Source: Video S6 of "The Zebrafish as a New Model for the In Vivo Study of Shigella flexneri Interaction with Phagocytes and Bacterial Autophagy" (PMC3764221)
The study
The authors inject the human gut bacterium Shigella flexneri into living zebrafish larvae and use live imaging to study how the bacteria and the host's phagocytes interact.

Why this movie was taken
It is part of the close-up description of wild-type Shigella with phagocytes. A 72 hpf lyz:dsRed larva (neutrophils red) received a sublethal dose of GFP-Shigella (green) in the blood and adjacent mesenchyme. Macrophages carry no label of their own; the authors recognise them as non-red cells made visible by green bacteria, from position and motility. The white arrow marks one such macrophage; the yellow arrow points to red neutrophils. One panel, a single 2 µm confocal section of the caudal area, one frame about every 2 min 28 s. The printed clock runs from 0 to about 1 h 41 min; zero is about 4 h 20 min after injection. Scale bar 10 µm.

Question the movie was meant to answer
How do the marked macrophage, the bacteria and the surrounding neutrophils behave over time, and do they affect one another?

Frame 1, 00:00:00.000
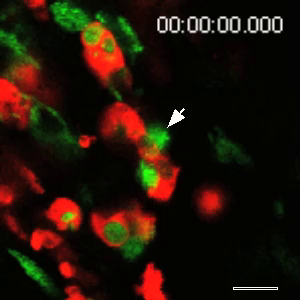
Two kinds of professional phagocyte are dealing with Shigella in the tail of a zebrafish larva. Neutrophils express dsRed from the lyz promoter; macrophages are unlabelled and show up only through the GFP of bacteria they carry. Both normally engulf bacteria into phagosomes, which acidify and digest them. From other work, Shigella flexneri rapidly escapes the phagosome and kills mammalian macrophages by pyroptosis (PMC6918081), whereas neutrophils usually contain and destroy it. The movie tests how one loaded macrophage fares, and whether it and its neutrophil neighbours affect each other.

More than four hours after injection, uptake is already well advanced. Several neutrophils hold rounded GFP compartments, some about 5 µm across, far wider than a single Shigella rod. Their rather even fill suggests GFP released from digested bacteria, or swallowed remains of infected cells, though one section cannot separate these. The arrowed macrophage is a compact, GFP-filled body closely apposed to neutrophils; its diffuse signal shows no separate rods, so bacterial viability is unclear. Mixed signal where they meet could be engulfment or simply overlap within the 2 µm section. Spindle-shaped, GFP-positive, dsRed-negative profiles nearby may be infected tissue cells such as muscle fibres, which the authors report in a companion movie. Neutrophil crowding suggests recruitment, but movement and cell fate cannot yet be judged.

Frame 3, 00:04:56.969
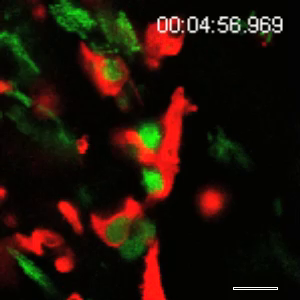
Neutrophils are actively scanning the infected site, while the arrowed macrophage barely moves. Its GFP-filled body shifts only about 2 µm and now looks rounder and smoother. That would fit a sluggish or injured cell, but a change in the optical section could also produce it, and nothing shows death yet. Around it, neutrophils rearrange within a single 2.5-minute step: one reaches a thin process to its edge, then an elongated neutrophil about 25 µm long, absent from this plane one frame earlier, lies along its other side with a small protrusion at the tip. Such reshaping fits actin-driven crawling, probably guided by signals from bacteria or damaged cells, though chance encounters remain possible.

The second GFP body just below was flanked by a neutrophil, then almost bare, and is now flanked again. It is therefore probably a separate infected cell or remnant that neutrophils probe, not cargo already secured inside one. By contrast, the neutrophil lower down keeps its large GFP compartment enclosed, consistent with stable containment.

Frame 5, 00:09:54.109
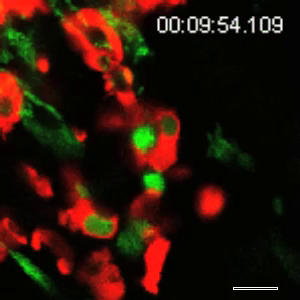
Neutrophils keep converging on the arrowed macrophage, which stays put. Its GFP-filled body shifts only about 1 µm and remains round and bright. The elongated neutrophil first bends into a crescent beneath and beside it; by the end, broad neutrophil bodies border much of the macrophage. The GFP edge is still distinct and no closed dsRed rim forms, so this looks like close contact or attempted uptake, not completed engulfment. The neutrophil now beside it holds its own weak GFP compartment about 4 µm wide, perhaps earlier, partly digested cargo; GFP taken from the macrophage is not shown, since the macrophage has not visibly lost any.

Lower down, a neutrophil crawls about 4 µm away with its GFP compartment, which stretches from round to oval inside the dsRed cytoplasm. Cargo that moves and deforms with the cell supports true internalisation. Toward the top, neutrophils with large, GFP-poor vacuoles enter the section, probably phagosomes or macropinosomes. The second GFP body stays in place as neutrophils touch and leave it, still uncontained.

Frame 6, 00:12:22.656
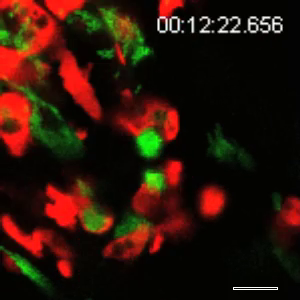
Neutrophil contact with the arrowed macrophage proves reversible. The dsRed bodies that bordered its lower side and flank have withdrawn within one step, leaving neutrophils only along its upper edge. Its GFP body stays bright and distinct, shifts about 2 µm and looks slightly wider, so the neutrophils have neither engulfed it nor visibly stripped its cargo. The small shift could be its own movement, pushing by neighbours or a change in the section.

Nearby, the vacuolated neutrophils have given way to a smooth, elongated neutrophil about 17 µm long, tapering toward the macrophage. That shape fits crawling, but a target cannot be inferred, and it may be a different cell. Other neutrophils now crowd the patchy GFP-positive area near the upper edge, possibly sampling infected cells or debris. The GFP-positive spindle cell keeps its place and shape, favouring a fixed tissue cell, probably an infected muscle fibre, over a migrating macrophage.

Lower down, the neutrophil's GFP compartment has rounded again, but its dsRed rim is now incomplete, so full internalisation is less certain than I said earlier.

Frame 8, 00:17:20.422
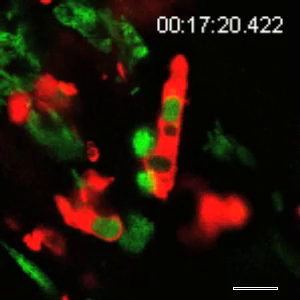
Neutrophils are again pressing on the arrowed macrophage without engulfing it. The neutrophil at its upper edge, or one just behind it, first sends dsRed-positive cytoplasm down its flank. One step later, a straight neutrophil profile about 32 µm long runs past both GFP bodies. This fits actin-driven crawling along tissue or through a narrow gap, although two cells in line could look like one. The macrophage and second body shift 1–2 µm away from it while the spindle-shaped infected cells stay put, so it probably pushes them. GFP and dsRed overlap only along the second body's edge, which suggests contact or early uptake.

The profile already carries at least one GFP-positive compartment and paler vacuoles, so cargo loading has not stopped this neutrophil from reshaping. Lower down, the dsRed rim closes around another neutrophil's GFP compartment as the cell moves about 3 µm, restoring confidence in internalisation. A nearby GFP rod of single-bacterium size remains uncollected.

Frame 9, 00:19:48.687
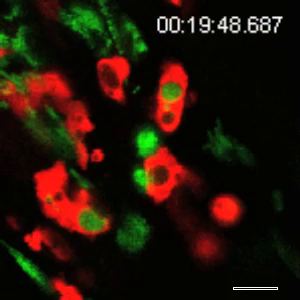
The long neutrophil profile resolves into two neutrophils, so I correct my last note: it was most likely two cells in line, not one 32 µm cell. Each keeps recognisable vacuoles as they separate by several micrometres. The upper cell, about 16 µm long, carries the GFP compartment and a small pale vacuole away from the macrophage. The lower one shortens to about 12 µm, and its large vacuole turns from oval to round, as expected when a squeezed cell relaxes. One cell splitting is unlikely, since neutrophils are normally post-mitotic.

The macrophage shifts about 1 µm back into the freed space, bright and intact, supporting passive displacement. The lower neutrophil still presses on the second GFP body, whose visible part is smaller; overlap stays at the edge, so partial uptake or simple covering both fit.

Another vacuolated neutrophil arrives within a few micrometres of the free GFP rod without taking it. Lower down, a neutrophil hauls its GFP compartment about 4 µm from the dim, GFP-positive body it had been touching, which stays behind.

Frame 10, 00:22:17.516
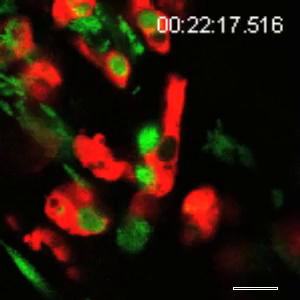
Neutrophils now approach the two infected bodies from both sides, still without engulfing the arrowed macrophage. The vacuolated neutrophil beside it sends a straight extension past it and stretches from about 12 to 27 µm, while its large vacuole moves about 6 µm the same way. This fits actin-driven crawling with cargo carried along, although a second cell in line remains possible. Its cytoplasm also wedges between the macrophage and second GFP body, but the macrophage stays bright and shifts less than 1 µm.

A second, ruffled neutrophil reaches a faint process to the far side of the second body. More of that body is visible again, so its earlier shrinkage was probably covering rather than uptake.

The neutrophil that had moved off probably continued about 17 µm farther, judging by its paired GFP compartment and pale vacuole; such speed contrasts with the near-stationary macrophage. The GFP rod also stays put, as expected for Shigella without flagella, while a neutrophil with a GFP-filled compartment lies nearby, perhaps newly arrived in the section.

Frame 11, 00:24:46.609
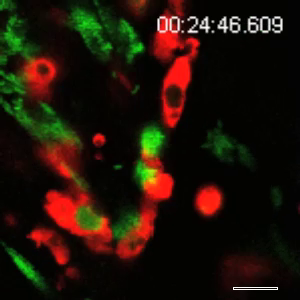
The vacuolated neutrophil leaves the arrowed macrophage, so contact again ends without engulfment. Its large vacuole advances about 12 µm as it contracts into a 16 µm spindle. Rounded dsRed-positive material remains at the second GFP body, so the 27 µm profile was probably two cells in line, though a shed fragment is possible. dsRed now wedges between the two infected bodies and overlaps both edges more strongly, especially on the second body, which suggests attempted uptake. The macrophage stays bright and shifts only about 1 µm.

The ruffled neutrophil moves off or out of the section and uncovers a hollow dsRed body about 2.5 µm wide, with a smaller one beside it. The hollow body has lain near here since the movie began, so this neutrophil did not shed it now; what looked like a knob was probably the body touching the cell. It is probably a fragment left by another neutrophil. A GFP rod appears nearby; whether it was released or uncovered is unclear.

Lower down, a neutrophil curves around the dim GFP body, perhaps an early phagocytic cup.

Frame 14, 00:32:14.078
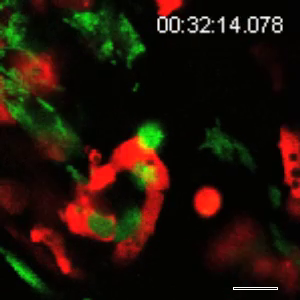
Neutrophils gather into a cluster around the second GFP body and the dim one, while the arrowed macrophage stays unengulfed at its edge. dsRed first withdraws from between the macrophage and second body, then wedges back in. Within the last step a broad lobe presses under the macrophage and arches about 10 µm to meet a neutrophil process opposite. This speed fits actin-driven protrusion, but several cells in contact could form the arch. The macrophage is rounder, still bright, and shifts under 1 µm, so direct harm is not shown.

The second body's free GFP shrinks as dsRed overlap spreads, strengthening the case for uptake, though covering remains possible. The dim body lies between two neutrophils, its apparent cup still open.

The vacuolated neutrophil crawls out of view. The small hollow dsRed body persists, sometimes with a satellite, as a shed fragment would; it shifts a few micrometres and ends up touching the arriving process without being taken in. The lower GFP rod vanishes, uptake unproven; the upper one remains uncollected.

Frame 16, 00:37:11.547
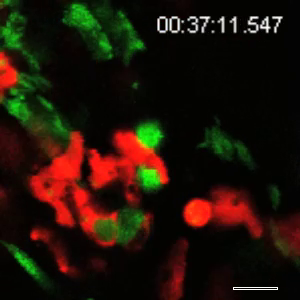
The neutrophils keep rearranging around the infected bodies, and the second GFP body emerges uneaten. Its dsRed overlap recedes over two steps, leaving it bright and discrete with a neutrophil only along its edge. I therefore withdraw my stronger case for uptake: neutrophils were mostly covering it. The arch also comes apart and partly re-forms, which fits several mobile cells touching rather than one long protrusion.

The arrowed macrophage stays bright, shifts under 1 µm and keeps a neutrophil pressed to its flank. Neutrophils nearby change outline within 2.5 minutes, so the contrast in motility persists, but its cause remains unknown.

Below, the long process beside the dim body withdraws, leaving a thin, incomplete dsRed rim, so engulfment is not shown. The adjacent neutrophil keeps its GFP compartment.

In the last step, vacuolated, branching neutrophils fill the side nearest the spindle-shaped infected cells. They hide the hollow dsRed fragment and the GFP rod beside it; covering is enough to explain this, and uptake is not shown.

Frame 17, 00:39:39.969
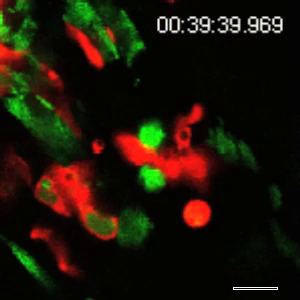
The neutrophil cluster disperses on one side of the two GFP bodies and re-forms on the other, so neutrophils keep exchanging places around targets they do not engulf. The cells between the second body and the spindle-shaped infected cells have gone, while a branched, vacuolated neutrophil now meets the one wedged between the two bodies. It may be the cell that lay beside the smooth dsRed sphere, about 9 µm away. The sphere itself, about 6 µm wide and present since the start, stays put with a few GFP-brighter spots inside and could be a rounded, possibly dying neutrophil.

The arrowed macrophage remains bright and shifts under 1 µm. The second body loses the process hooked along its flank, and the dim body is left without its thin rim, which weakens the case for uptake of either. By contrast, the adjacent neutrophil's GFP compartment elongates within a nearly complete dsRed rim, supporting true containment.

Slender neutrophils now lie along the spindle-shaped cells, which probably guide or constrain their crawling. The hollow dsRed fragment is uncovered again, about 3 µm from where it last showed, so the neutrophils that crowded it pushed it aside at most and did not take it up.

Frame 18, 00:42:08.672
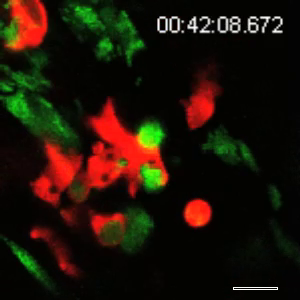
Neutrophils shift their main contact to the opposite side of the two infected bodies and grip both more broadly, still without closing around either. The neutrophil between them, or several cells touching, now forms a branched mass with a forked end. One lobe curves about halfway around the second GFP body, resembling an open phagocytic cup, while dsRed overlap widens along the arrowed macrophage's lower edge. Earlier contacts like this reversed, so uptake remains unproven. The macrophage stays bright and in place, even as the vacuolated neutrophils on the far side leave; one, perhaps, is the cell now about 10 µm away.

A vacuolated neutrophil with a small GFP compartment joins the mass. The hollow dsRed fragment now touches it and looks like a knob on its outline.

Below, the neutrophil's GFP compartment rounds up and moves 2–3 µm against the dim body, which stays outside it. Its GFP drops by about a third in this one step while the dim body's does not, which could be the start of quenching or digestion, or a thinner slice through the compartment. The smooth dsRed sphere neither moves nor changes shape, consistent with an inactive or dying neutrophil.

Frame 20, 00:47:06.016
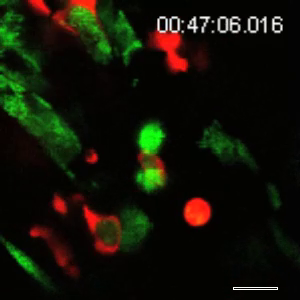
The neutrophil cluster breaks up within two steps, and the arrowed macrophage again outlasts its neighbours. The branched mass gives way to one compact neutrophil about 13 µm wide, wedged between the two bodies with a dim GFP compartment, so it was probably several cells in contact. That neutrophil then largely leaves the section; a thin dsRed rim around dim GFP remains, either its last slice or a cargo-bearing fragment. The macrophage is bright and nearly stationary and its dsRed-overlapped edge clears, so the broad grip was not engulfment. The second body keeps some overlap.

The hollow dsRed fragment stands alone once more after its contact with the neutrophil mass, still not taken up.

Below, the dsRed rim closes around the neutrophil's GFP compartment, supporting containment, while the GFP inside keeps fading to about half its level of 7 minutes earlier. The dim body stays outside and keeps its signal, so bleaching alone is unlikely; quenching or digestion within the phagosome fits better. Near the upper edge, a neutrophil encircles part of a patchy GFP-positive area, then spreads along its flank, either attempting uptake or crawling over an infected cell. The GFP rod remains uncollected.

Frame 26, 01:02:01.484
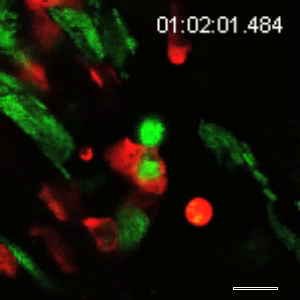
Neutrophils abandon the two infected bodies and then return, nearly surrounding the second one while the arrowed macrophage still escapes engulfment. By 52 minutes both bodies are almost bare, and the second is whole, so the earlier overlap had not consumed it. Both bodies and the smooth dsRed sphere have just jumped 3–4 µm together, and they drift back over the next 10 minutes, so the tissue moved rather than the macrophage; its brief elongation fits a changed section. The same change brings a row of GFP rods into view along a spindle-shaped cell. From 57 minutes neutrophils press in again, and dsRed now borders most of the second body. Less of its GFP is free, which fits a phagocytic cup, but covering by several cells remains possible.

Below, the neutrophil's compartment darkens to about a fifth of its GFP at 40 minutes inside a persistent dsRed rim, while the dim body touching it keeps its signal. This favours quenching or digestion in the phagosome over bleaching.

A vacuolated neutrophil touches the smooth sphere and leaves within one step. The sphere keeps its shape, consistent with a dead or inactive cell that is not being cleared. The hollow dsRed fragment likewise survives close neutrophil contact.

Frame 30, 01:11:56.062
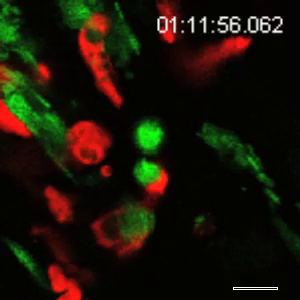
The smooth dsRed sphere disappears within one 2.5-minute step, after keeping its rounded shape and rough position, within about 4 µm, since the movie began. Only a faint, grainy dsRed patch with a GFP speck remains, about 2 µm away, which fits a dying, cargo-bearing neutrophil lysing and losing its cytoplasmic dsRed. Displacement out of the section remains possible. No neutrophil is seen taking it up.

The arrowed macrophage stays bright and shifts only about 1 µm. A branched, vacuolated neutrophil extends an arm almost to it, then withdraws into a rounded body about 10 µm wide. The hollow dsRed fragment now lies about 5 µm from where it was, so that neutrophil probably pushed it aside.

The second GFP body again emerges whole as its dsRed surround opens to a cap on one side, so the apparent cup did not complete engulfment. Instead, dsRed now runs beneath the dim body from the adjoining neutrophil, perhaps a new cup. That neutrophil's own compartment is now dark, although the dim body beside it keeps its GFP. Near the spindle-shaped infected cells, neutrophils keep crawling with vacuoles and GFP cargo.

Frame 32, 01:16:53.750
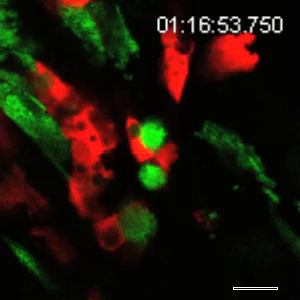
A neutrophil carrying weak GFP cargo crawls straight to the arrowed macrophage and moulds itself around it. Its front advances about 11 µm in one step, stretching the cell to roughly 23 µm. Its rear then catches up, bringing a 3 µm GFP compartment alongside the macrophage, a crawling cycle probably driven by actin protrusion and rear contraction. dsRed borders the lower flank and wedges between the two infected bodies, perhaps from a second cell. The macrophage stays bright and shifts about 1 µm, so engulfment is still not shown.

The second body loses its dsRed cap and remains whole. The dsRed beneath the dim body also withdraws, so that apparent cup failed too.

Several vacuolated neutrophils probably make up the mass now lining the spindle-shaped infected cells. It presses against the hollow dsRed fragment, which still shows as a small knob at its edge and has not been taken up.

Where the smooth sphere vanished, grainy dsRed persists with a GFP rod, then separate specks. This strengthens the case for lysis, possibly exposing bacteria, though their viability is unknown.

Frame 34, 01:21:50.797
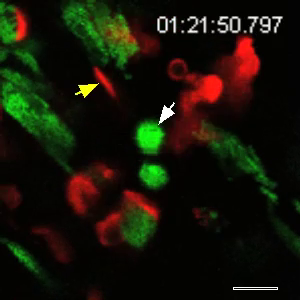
The neutrophils let go of both infected bodies within two steps, so even the moulded contact on the arrowed macrophage was reversible. The neutrophil with the 3 µm GFP compartment first stretches a thin process away from the macrophage, then is gone. The slender, marked neutrophil profile about 8 µm long, now lying along the direction of that process, may be part of it or another cell. The macrophage remains bright and shifts about 1 µm, having been neither engulfed nor visibly emptied.

A second neutrophil swings around the second body as a crescent, nudging it about 1 µm; the body returns once freed, which fits passive pushing. That neutrophil probably then moves to the dim body, where dsRed now caps the side opposite the older contact. This could be a new cup, but earlier ones failed.

On the macrophage's other side, neutrophils stream in, one bearing a hollow 4.5 µm dsRed ring on a thin neck. Such rings can therefore be vacuole-bearing tips, perhaps before shedding. The free hollow fragment is still there. The lysis debris persists uncollected, and so does the small GFP rod cluster near the upper edge, fainter than in the first half hour.

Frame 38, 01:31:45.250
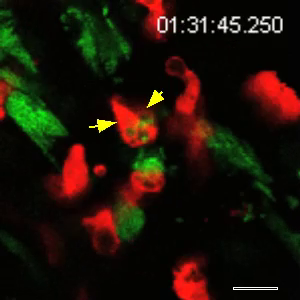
The arrowed macrophage finally breaks down, and neutrophils take up its remains. After more than 80 minutes as a compact body, it spreads within one step from about 6–7 to 10 µm, and its GFP dims by about a third and turns coarse and streaked, as expected if a dying cell ruptures and its packed bacteria loosen. In the authors' companion movie, a labelled macrophage that dies loses its cytoplasmic label while its bacteria spread apart in much the same way. The marked neutrophil's tip already touches it in that frame, so whether contact triggered rupture or followed it cannot be ordered; death driven by Shigella is a plausible cause.

Neutrophils then cover the material within 2.5 minutes. By the end its original mass is gone, and the two marked neutrophils hold several GFP-positive vacuoles about 1–2 µm wide, good evidence for phagocytosis in pieces. Earlier failures suggest neutrophils handle loose bacteria and debris more readily than an intact cell.

Another neutrophil cups the second body from below. Its uncovered GFP narrows to a ragged upper half, but most of its signal persists beneath the dsRed, so covering is more likely than uptake. The lysed sphere's debris breaks up and drifts about 9 µm as loose GFP rods appear.

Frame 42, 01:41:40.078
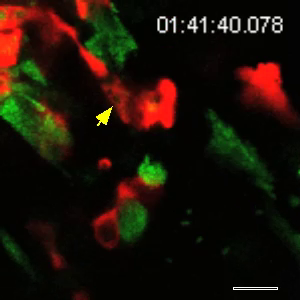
The two neutrophils that scavenged the arrowed macrophage part company. The last sizeable clump of its GFP lies inside their dsRed. One step later a compact neutrophil, about 10 µm long, holds three or so separate GFP vacuoles, while the rounded cell marked as its partner sits about 20 µm away with no clear cargo in this section. This supports piecemeal phagocytosis. The loaded neutrophil then spreads beside a newly arrived one, still motile, and its vacuoles fade, perhaps through acidification and digestion, or because they leave the section.

The second body again emerges whole, about 6 µm wide, after a neutrophil cups it and withdraws, so it was not engulfed. Its ragged edge and short GFP projection could still mean damage. The dim body also stays outside, next to a neutrophil whose own compartment remains dark. The hollow dsRed fragment also lies free, uncollected since the start.

Near where the lysed neutrophil lay, the dsRed debris fades out and scattered GFP rods remain, probably uncollected bacteria of uncertain origin and viability. The macrophage's loss thus leaves mobile, cargo-bearing neutrophils, although the trigger for its death remains unresolved.

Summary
Neutrophils patrol the infected tissue by rapid crawling, carry Shigella cargo in vacuoles and test infected bodies by touch. They largely leave intact targets alone and scavenge one once it breaks down. At 0 min, more than four hours after injection, several neutrophils already hold GFP compartments, and the arrowed macrophage is a compact GFP-filled body. For over 80 min it stays bright and almost stationary while neutrophils press on it and leave (10–12, 17–20, 32–37, 42–47 and 77–82 min). Two GFP-positive neighbours of uncertain identity also outlast apparent phagocytic cups, and a hollow dsRed fragment about 2.5 µm wide lies uncollected throughout. Between 40 and 67 min one neutrophil's GFP compartment goes dark inside its dsRed rim. Near 72 min a dsRed sphere present since the start, probably a dying neutrophil, abruptly loses its dsRed, leaving grainy material and GFP. At 84 min the macrophage has spread, dimmed and turned coarse, and neutrophils cover it within 2.5 min. They then carry its GFP in several small vacuoles. By 102 min the macrophage is gone, while cargo-bearing neutrophils still crawl.

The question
The movie answers this partly. It clearly shows the sequence: a static, loaded macrophage with repeated, reversible neutrophil contacts (00:19:48, 00:37:11), an intact body at 01:11:56 and 01:21:50, breakdown at 01:24:19, uptake in pieces by 01:31:45, and mobile neutrophils where it had been at 01:41:40. The macrophage's breakdown therefore affects the neutrophils by giving them bacteria and debris to engulf. Whether neutrophils affect the macrophage is unresolved: it was free of dsRed contact in this section at 01:21:50, but a neutrophil tip already touched it when breakdown was first seen. Death driven by Shigella is plausible, since a labelled infected macrophage in a companion movie loses its cytoplasmic label as its bacteria spread in a similar way, but no death marker was used here. The macrophage's GFP body widens slowly from about 5 to 6 µm before breakdown; this could be bacterial growth, but focus drift contributes. The single section also cannot show contacts above or below, or whether bacteria were alive.

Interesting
First, the neutrophil beside the dim body has a GFP-filled compartment at 00:37:11 that fades stepwise to about a fifth of its 40 min level by 01:02:01 and stays dark, while the touching dim body keeps its GFP. I am fairly sure the loss is real and not bleaching, because the compartment can be followed within its rim. Its cause could be acidification, digestion or oxidation; in other work, oxidants in neutrophil phagosomes bleach bacterial GFP (PMC9900177). Full z-stacks with a stable bacterial label and a pH-sensitive dye would test it.

Second, neutrophils repeatedly release intact infected bodies, yet cover the macrophage within minutes of its breakdown. Loss of integrity may expose "eat-me" signals. The pattern is clear; the cause is a guess. Annexin V reporters, a macrophage membrane label and laser lysis of single loaded macrophages would test it.

Third, the dsRed sphere seems to lyse, and GFP rods lie uncollected nearby at 01:41:40. Dying neutrophils might release bacteria that escape clearance. I have low confidence in that link. A death dye, photoconvertible bacteria and a viability reporter would test origin and survival.

